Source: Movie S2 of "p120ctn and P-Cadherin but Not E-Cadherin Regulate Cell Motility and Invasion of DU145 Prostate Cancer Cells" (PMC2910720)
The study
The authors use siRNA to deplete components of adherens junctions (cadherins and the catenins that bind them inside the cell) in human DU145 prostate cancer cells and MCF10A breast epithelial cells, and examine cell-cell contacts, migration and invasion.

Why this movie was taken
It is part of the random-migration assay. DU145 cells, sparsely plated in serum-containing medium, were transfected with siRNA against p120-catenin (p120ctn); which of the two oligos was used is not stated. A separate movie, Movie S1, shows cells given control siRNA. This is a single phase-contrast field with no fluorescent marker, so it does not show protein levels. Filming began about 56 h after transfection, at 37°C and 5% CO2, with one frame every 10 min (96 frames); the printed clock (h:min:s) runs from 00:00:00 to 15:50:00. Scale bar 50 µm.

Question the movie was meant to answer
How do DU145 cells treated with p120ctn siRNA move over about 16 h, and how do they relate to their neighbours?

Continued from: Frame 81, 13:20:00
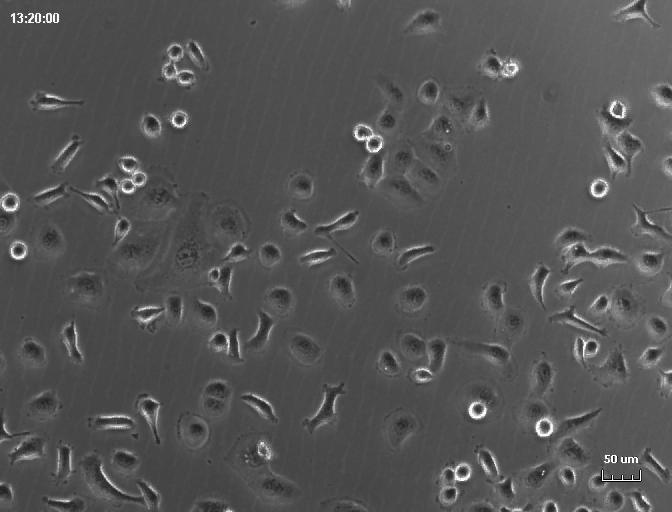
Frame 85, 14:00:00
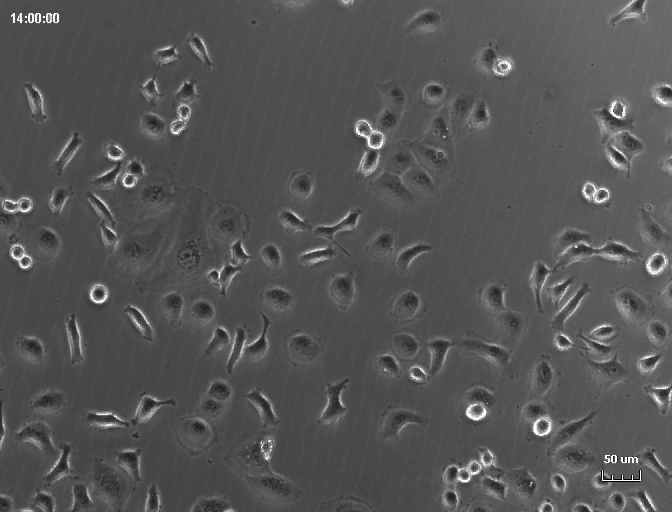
Mitosis accounts for most of the rounding left open earlier. The two far-left cells divide by 13:40 and 13:50, so both were mitotic, including the one that had detached from its neighbour. Spheres at upper left and upper right also split by 13:50. The three upper-left bodies become three spreading cells; the thin thread drawn out between two of them is probably a midbody bridge, which marks those two as the sisters and the third as their older neighbour. A flat cell below the left-hand group becomes a sphere between 13:50 and 14:00, and its fate is open.

Crawling also remodels contacts. At far upper left, a tailed cell broadens its front crosswise while its tail still holds, then loses the tail in the last step and ends nearly perpendicular to its old axis, so repolarisation preceded rear release. Beside the large flat cells, two spindles lose their tip contact by 13:40 without rounding, probably under traction. Near the centre a cell meets its branched neighbour at a new tip contact, and the lower-left pair that had parted touches again by 13:50. Junctions can still be attempted, but these are narrow and untested.

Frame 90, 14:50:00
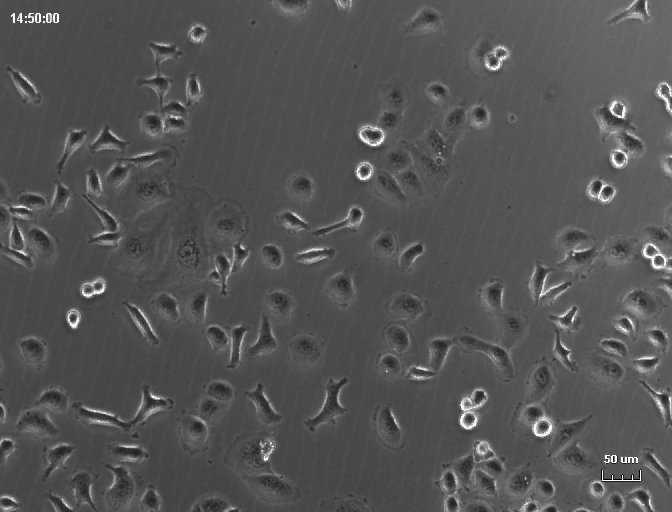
Newborn cells are regaining anchorage while interphase cells keep losing it. The flat cell whose rounding I left open was mitotic: it divides by 14:30. A sphere beside the right-hand group also splits by about 14:40. At lower right, a large flat cell rounds up by 14:30 and divides by 14:50, while the sphere it had been touching, round since 05:20, still has not. The two far-left pairs of daughters, still round at 14:00, become a loose group of elongated cells. The small bright cells at the bottom right spread against one another, so close packing can still be rebuilt, although one among them blebs from 14:10 onward.

Some recoil is very abrupt. A long spindle at right shortens into a small, branched cell between 14:40 and 14:50, and a left-hand spindle balls up in the same step, probably as contractile tension frees one end; mitotic entry remains possible for the latter. The far upper-left cell rounds by 14:10 but re-elongates undivided, favouring contractile release there.

At the upper island, the two spheres that had come together merge into one lobed outline by 14:40 and a smoother oval by 14:50. They were separate cells, so this may be fusion, or one riding over the other. The new central tip contact gains no broad border.

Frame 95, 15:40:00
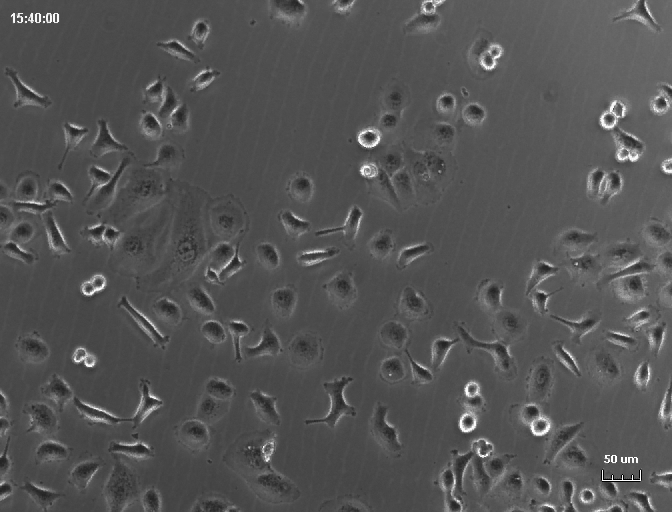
Cells at right are resetting their polarity through contraction and re-spreading, without dividing. The recoiled branched cell re-elongates by 15:20 and sends out a third arm by 15:40, so it had lost grip rather than entered mitosis. A nearby horizontal spindle shortens to a bright oval by 15:20, then elongates almost perpendicular to its old axis, probably rebuilding its adhesions along a new one. An upper-left spindle similarly rounds by 15:20 and re-elongates undivided.

Division continues: the isolated left-hand rounded cell, probably the spindle whose collapse I left open, becomes two bodies by 15:40. Daughters at far right regain anchorage quickly, one becoming a long spindle across a flat neighbour by 15:40. Beside the upper island, a sphere shows two bodies at 15:10 but one bright, irregular body afterwards; overlap or furrow regression could explain this. The bottom-right cell that began blebbing at about 14:10 is still blebbing and has not spread, so it is possibly dying.

Contacts remain uneven: two side-by-side spindles at right shift to narrow contact, while the lower-left tip-joined pair stays linked.

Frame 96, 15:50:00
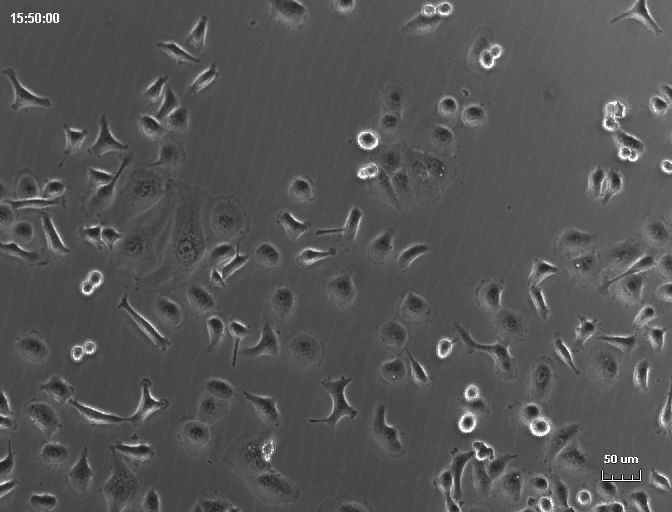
Contractile recoil and re-spreading still dominate in the last step. At right, the cell that had just sent out a third arm collapses into a compact star, so its new anchorage did not hold. Right of centre, a tapered cell shortens into a bright oval; release from the substrate or mitotic entry could explain this, and the movie ends first. Elsewhere, an oval cell near the large flat cells draws out into a teardrop, and an upper-left cell lengthens into a spindle, both probably regaining traction.

The lower-left pair keeps its tip contact as the thin link shortens and thickens, so a narrow junction can survive pulling. The irregular body beside the upper island again shows two lobes, making overlap or blebbing likelier than the furrow regression I suggested.

Over 16 h, these cells mostly crawl individually, divide often and hold contacts unevenly. Whether p120ctn loss causes that needs Movie S1 and protein measurements.

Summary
Epithelial cells balance traction on the substrate against cadherin junctions, which connect through catenins to actin; division repeatedly resets both. At 00:00, many of these p120ctn siRNA-treated DU145 cells are round and weakly spread, but by 05:50 most have spread or become spindle-shaped. Mitotic rounding removes or thins some contacts (00:30, 06:10–07:00), and daughters usually regain anchorage within tens of minutes. The population visibly grows.

Between divisions, cells crawl with long tails, several of which vanish within single 10 min steps (07:30–07:40, 08:30–08:40), probably when actomyosin tension exceeds rear adhesion. They often re-elongate along a new axis. Small contacts also part without rounding (04:40, 09:30, 13:40), but some cells stay associated: a compact trio holds until about 12:30 then loosens, a lower-left sister pair parts at 13:20 but touches again by 13:50 and is joined at 15:50, and the upper island thins and reorganises without fully scattering. Several thin threads, including those between sisters at 08:40 and 14:00, were probably midbody bridges rather than junctions.

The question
Most cells crawl individually, changing direction as they retract and re-spread. They meet neighbours mainly through brief, narrow contacts, as the scattered spindles and branched cells at 05:50, 09:00 and 15:50 show. The clearest non-mitotic separations are at 04:40, 09:10–09:30 and 13:40. The control field (Movie S1) looks very different: from start to finish most cells sit in compact islands with continuous shared borders, islands enlarge, and cells round and divide within them without breaking them up. A few control cells are lone spindles, one with a long tail, so those shapes are not peculiar to treatment. This fits loss of p120ctn, which in other cells exposes cadherin to endocytosis [PMC11532153]. Cohesion is reduced, not abolished: the large flat cells share broad borders at 12:30. Speed, persistence and contact lifetimes were not measured, and one field per condition, without protein levels or the second oligo, cannot prove the cause.

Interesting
1. Cells round up and re-spread without dividing (10:00–10:20, 14:10–14:50, 15:20). This could reflect excess Rho-driven contraction or weak substrate adhesion. I am confident of the behaviour, not the cause. Test: compare its frequency with control, inhibit ROCK, and image paxillin and active RhoA.

2. Two very large cells round up (04:50, 07:30) and divide with vigorous blebbing, and their four daughters become the large flat cells at left, so these are cycling rather than senescent. In other cells, p120 loss causes violent membrane oscillations at anaphase and multinucleation through misplaced RhoA activity [PMC5192218]; the blebbing and great size might share that origin, or be ordinary in this cancer line. Test: film histone and RhoA reporters, and count blebbing divisions and nuclei per cell in control and siRNA cells.

3. Some rounded cells never divide. Two lower-right spheres stay round from 05:20 and 05:40 to 15:50, although most rounded cells divide within about an hour. At the upper island, two spheres that met by 12:20 become one round body by 15:50, with about 1.3 times the footprint of either. Mitotic arrest, lost anchorage or slow death could hold the first pair; fusion or overlap could explain the second. Test: image DNA, tubulin and a membrane label, with a viability dye.

